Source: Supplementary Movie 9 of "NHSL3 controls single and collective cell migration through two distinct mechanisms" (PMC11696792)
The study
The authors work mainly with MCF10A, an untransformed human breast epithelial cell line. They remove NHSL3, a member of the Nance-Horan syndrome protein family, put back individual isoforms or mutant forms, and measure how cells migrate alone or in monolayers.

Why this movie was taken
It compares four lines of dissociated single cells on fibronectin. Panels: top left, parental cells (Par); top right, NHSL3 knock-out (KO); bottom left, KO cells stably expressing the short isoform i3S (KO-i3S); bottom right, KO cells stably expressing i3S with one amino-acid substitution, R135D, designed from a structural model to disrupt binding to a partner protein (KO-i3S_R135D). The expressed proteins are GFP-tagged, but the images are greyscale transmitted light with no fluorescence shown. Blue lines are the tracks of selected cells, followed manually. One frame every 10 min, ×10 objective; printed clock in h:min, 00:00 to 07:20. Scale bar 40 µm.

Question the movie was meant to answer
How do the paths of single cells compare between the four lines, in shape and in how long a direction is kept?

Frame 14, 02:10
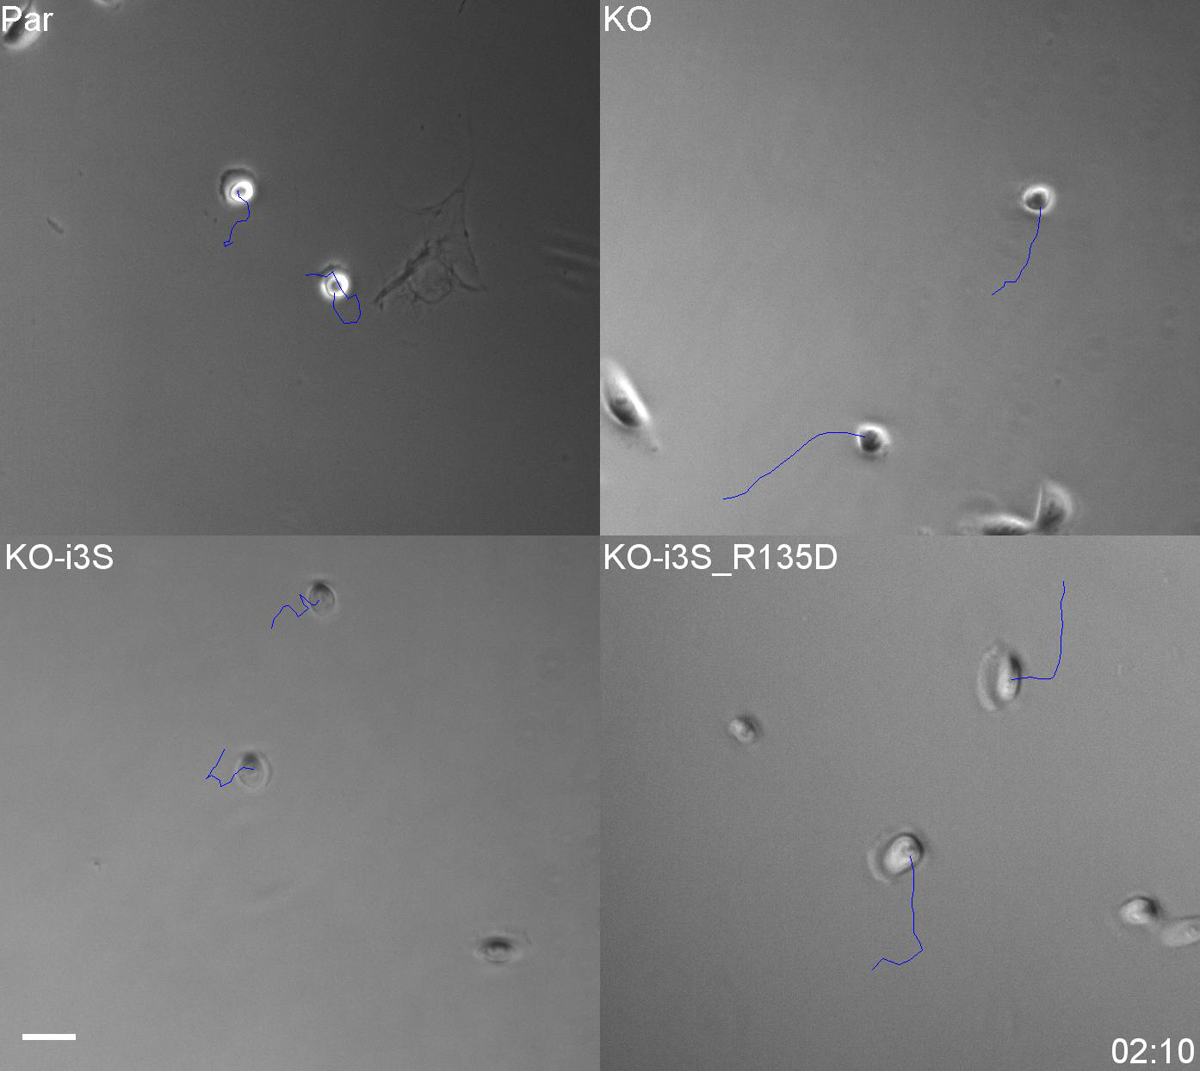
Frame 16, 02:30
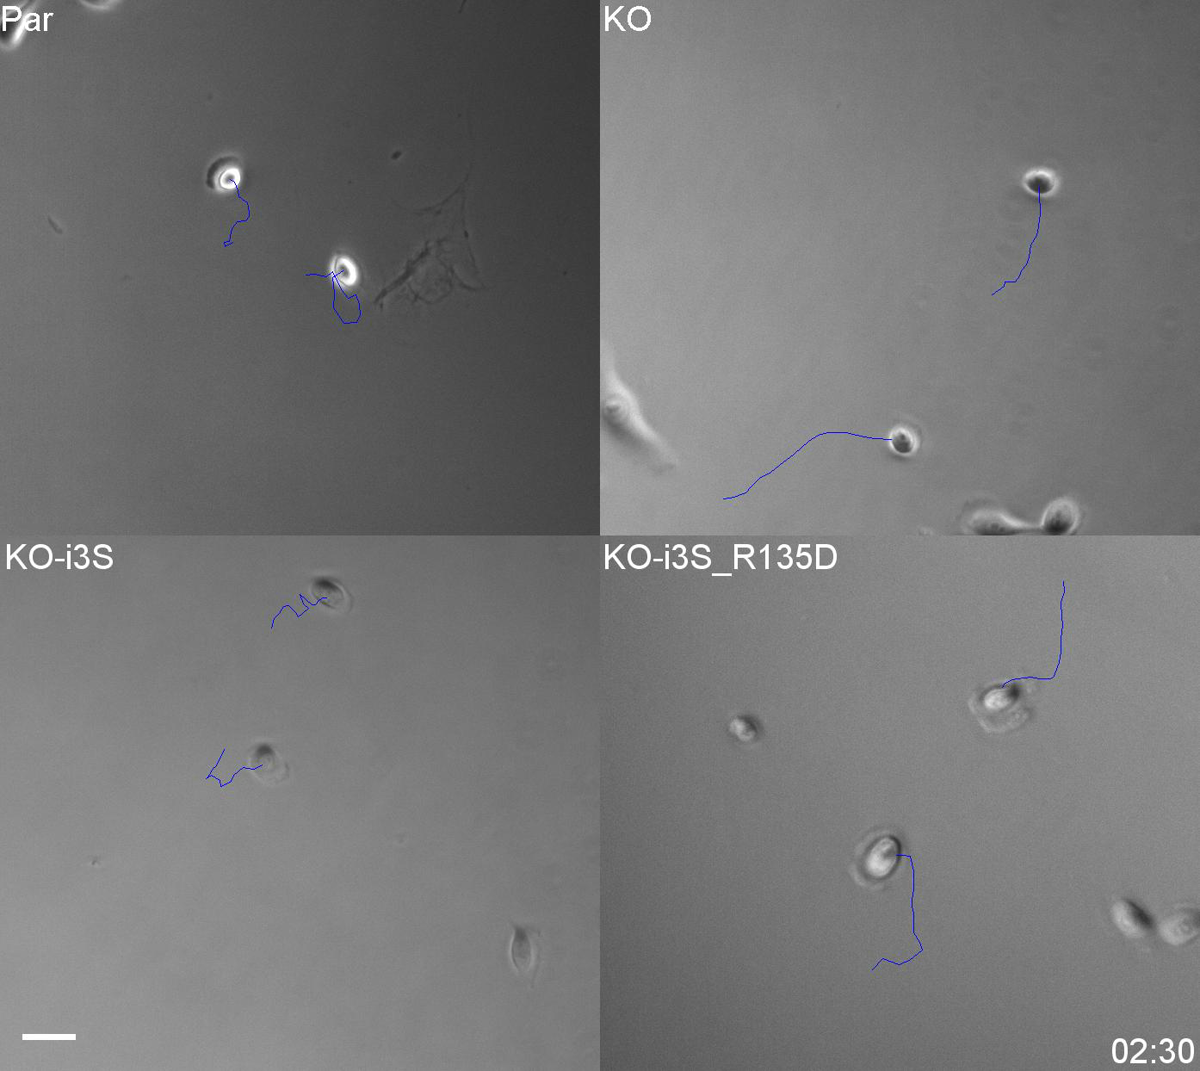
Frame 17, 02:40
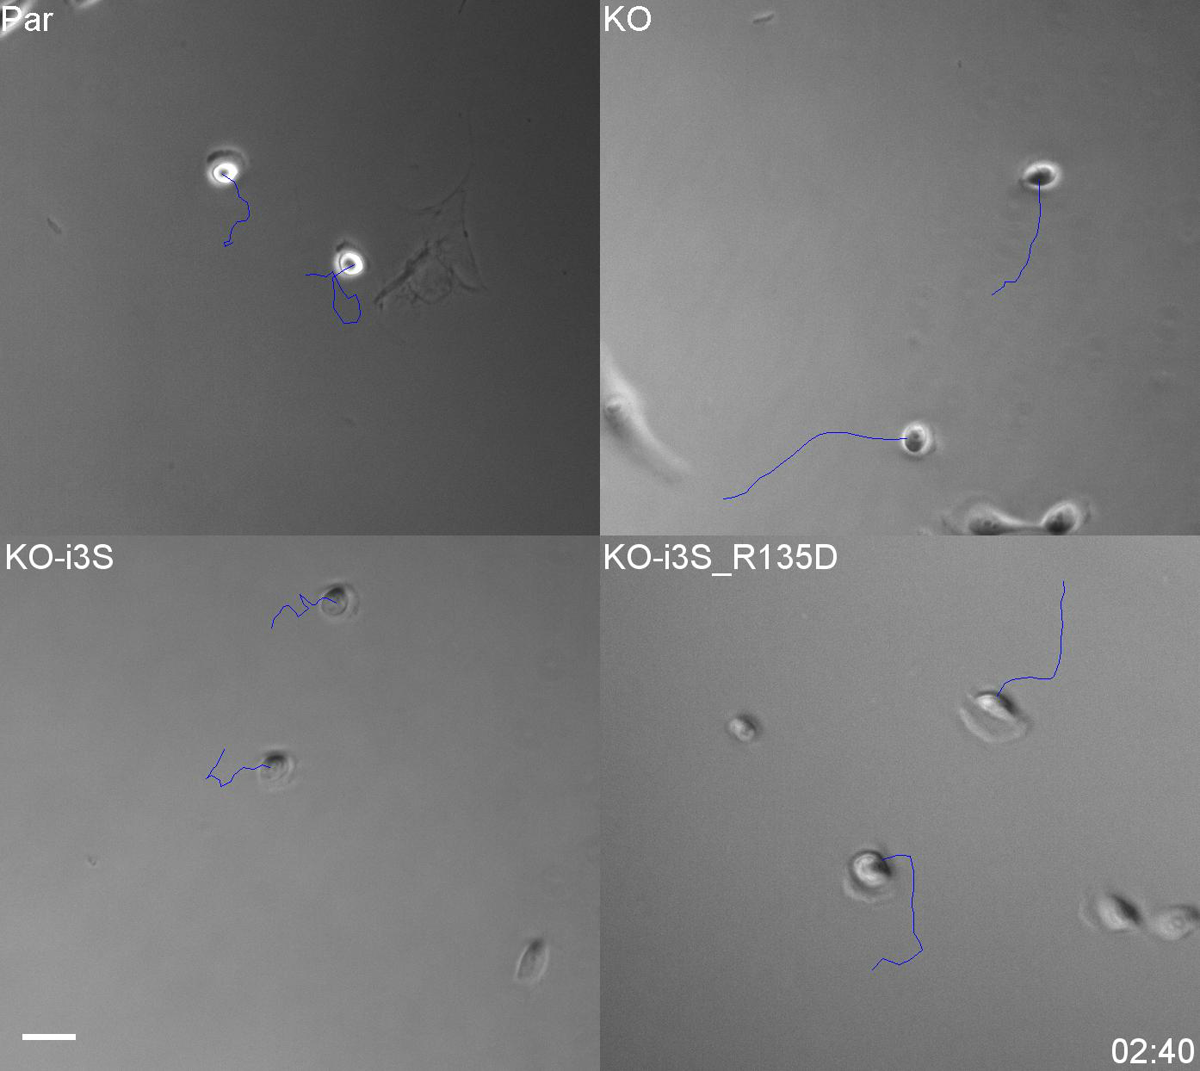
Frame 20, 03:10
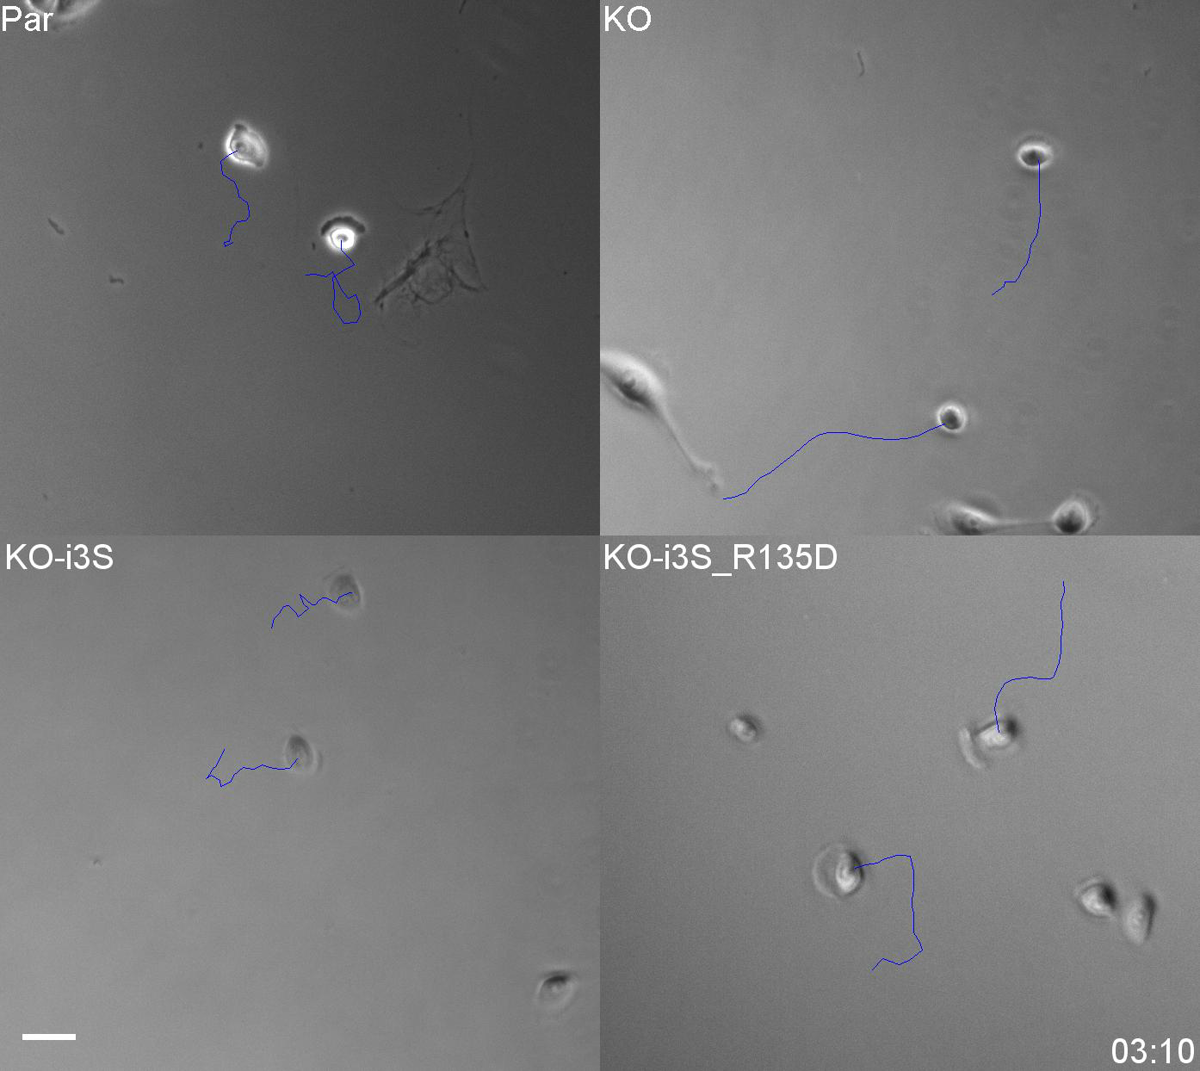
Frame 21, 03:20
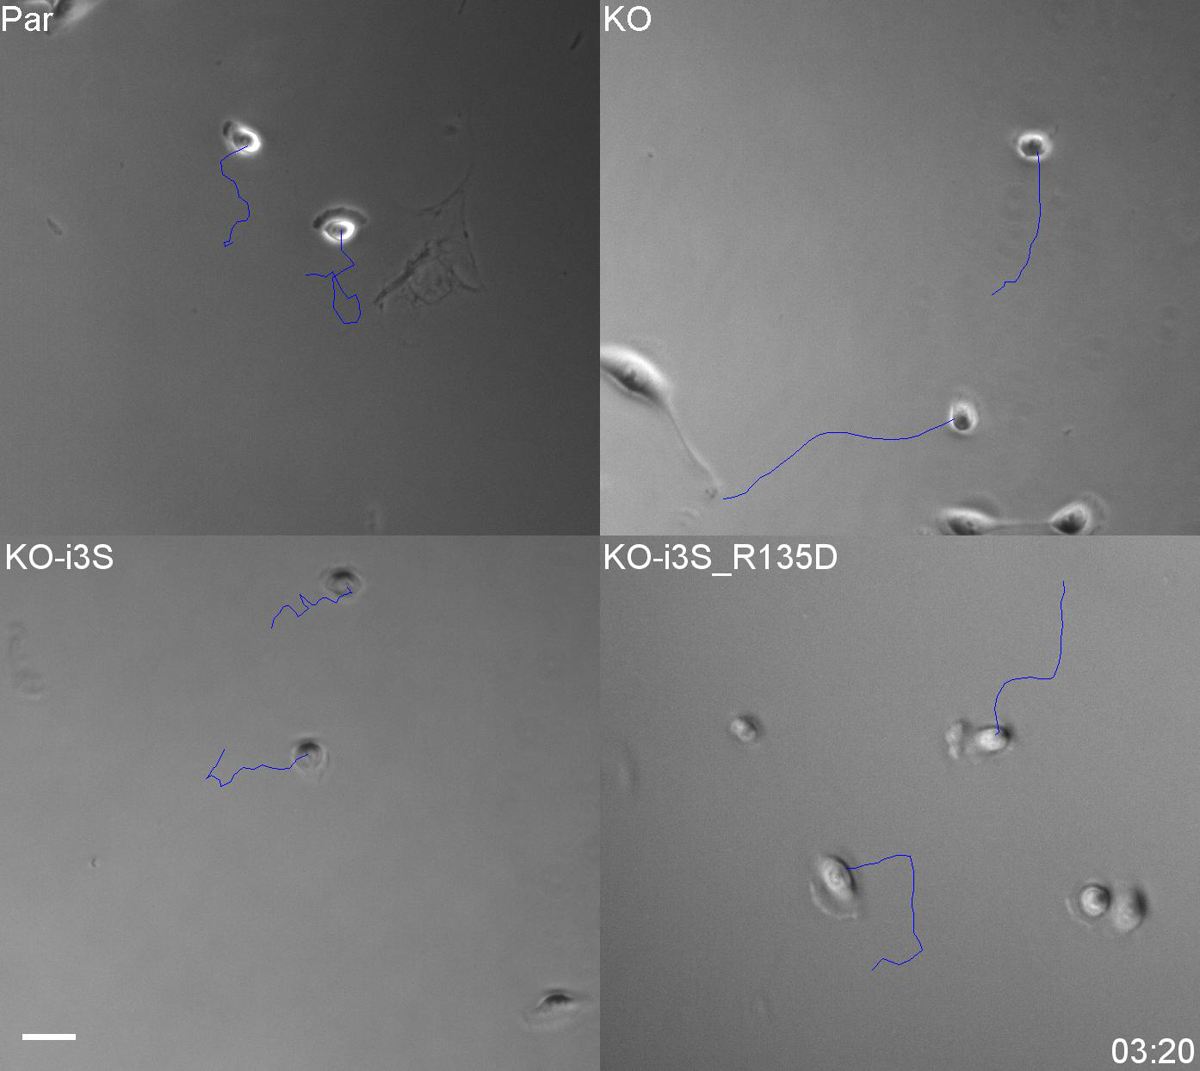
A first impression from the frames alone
A neighbour's 'tail' begins as a protrusion that reaches the site vacated by the tracked KO cell and anchors there. Note 12 calls this structure a long tail, but the frames suggest it grew first. At 02:10 the cell has a short point. By 02:30-03:00 the tip advances some 30 µm or more toward the start of the lower tracked cell's path while the body hardly moves. By about 03:10 the tip lies within about 10 µm of that start, and then the body withdraws the other way, stretching a thin strand. After release by 03:40 a small bright remnant stays near that spot to the end. Inference: the departed cell may have left an adhesive footprint that captured the neighbour's protrusion. This would be a second, independent hint of footprint sensing, apart from the lower KO cell following the upper one's path. Coincidence with one site is possible.

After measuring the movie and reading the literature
Cell's tail began as a second front
One breast cell lacking NHSL3 put out a long arm that ended at the edge of a spot another cell had left about three hours earlier, then pulled away the other way, stretched the arm to a thread and left a small piece behind; whether the vacated spot mattered cannot be told from this single event, and chance is likelier.

What cannot be settled comes first. The idea that a departed cell's footprint caught a neighbour's arm needs many protrusions scored at vacated and at matched unvisited sites, and the matrix stained. Neither is possible here: there is one event and one comparison.

The event itself is real (1 cell, 1 movie). In the knock-out panel an untracked cell at the left edge has, at 02:10, a short point facing down and right. Over an hour it grows about 56 µm; between 02:30 and 02:50 it gains some 18 µm while the body moves about 4 µm. So the later 'tail' was first a protrusion. The body withdraws up and left, the arm stretches beyond 100 µm, lets go by 03:40, and leaves a piece that stays until the end, where nothing was visible before.

Two details need correcting. The body was already retreating at 03:00, before the tip arrived. And the drawn track start lies about 6 µm from the cell it marks; the remnant sits about 15 µm from that cell's centre, on the rim, roughly 40% inside the tight outline.

I think chance is likelier (about 75%). From the body's position in mid-elongation the arm kept one bearing, close to that of the site, before it could touch it; from a later body position the bearing varies more. Some 13-22% of possible bearings would end on or beside the same track, and the site was picked afterwards. One R135D cell made a similar tail whose tip lay 27-28 µm from any ground occupied in frames 1-19.

One result goes against me. That R135D tail released cleanly: no remnant in 0 of 1, against 1 of 1 at the vacated site. It is what capture would predict, but with two cells of different genotype it carries little weight. Cells were seeded 24 h before filming, so earlier visits are unknown. None of five other movies, in sampled frames, showed the full sequence.

Seen: an arm grew, ended at a vacated rim, became a tail and left a piece. Untested: why it stopped there and why the cell went the other way. The nearest opened work, on MDCK cells, already shows two-ended cells and lasting adhesive footprints; tip-anchored long extensions are known in WAVE-deficient fibroblasts. The source paper's figures for this experiment show persistence, tracks, speed and displacement, not this. It is a weak hint, not independent evidence of footprint sensing.

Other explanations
1. Footprint capture at the vacated rim; about 20%. For: position of tip and remnant; remnant in 1 of 1 at a vacated site against 0 of 1 at unvisited ground; adhesion-easing footprints documented (PMC8257581). Against: 13-15% of in-panel bearings at this reach end on the lower cell's visited area, 21-22% allowing 7 µm, across four body positions; the site was chosen after the fact; the tip stopped at the rim and did not follow the track. Dishes were seeded 24 h before filming, so 'unvisited' ground may have been visited; this weakens the R135D comparison in both directions.
2. Fixed rear adhesion from the beginning: excluded for this event, about 2%; the tip moved 56 µm outward first.
3. Attraction at a distance by a diffusible cue or unseen filopodia: about 3%. Consistent with the aim; no direct evidence.
4. Pre-existing debris as anchor: no object resolvable in frames 6-16; sub-resolution debris not excluded.
5. Incomplete division: unlikely; no rounding or second body, unlike dividing cells in Movie 6.

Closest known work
Nearest: PMC8257581 (opened by passages). MDCK and Caco2 cells, more mildly RPE1, leave long-lived fibronectin/laminin footprints that ease spreading and confine later movement; static cells can be over 100 µm long with an active pole at each end. Same: two-ended cells, footprint idea. Differs: many cells and conditioned substrates. Left as new: only the placement of 1 protrusion's end and remnant at another cell's vacated rim.
PMC7407199 (opened by passages): WAVE-complex-deficient fibroblasts extend long pseudopods anchored at the tip; there the body is pulled toward the tip, here it leaves.
PMC9091308 (opened by passages): malignant MCF10CA cells form hyaluronan/vesicle trails and move in a more coordinated way than normal MCF10A. Differs: path following, malignant line.
PMC10431708 (opened by passages): fibroblast membrane tracks, shed from retraction fibres, steer cancer cells. Differs: cell types; established guidance.
PMC11473597 (migrasome review; search result only, not opened): vesicles form on retraction fibres; the remnant here could instead be a torn cell fragment.

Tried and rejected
Automatic tip detection fails at frames 21-22, when the strand separates from the body mask; the separated distal piece was used. The neighbour touches the panel edge in most frames, so its upper front is partly cropped and body labels at frames 14-15 are unreliable. R135D tip lengths jump by up to about 30 µm between frames. The first R135D gap of 23-32 µm used detected tips over frames 24-33; the repeat at frames 28, 30 and 33 gave 27-28 µm. Movie 6 KO-i1 frame 28: an elongated cell's end meets its own earlier path and withdraws with no visible remnant: ambiguous, not counted; if counted it speaks against capture. Movie 6 KO strands are mostly between dividing daughters: not counted. A remnant-like object in Movie 8 appears between frames 38 and 40 with no tail nearby, probably landed debris: not counted.

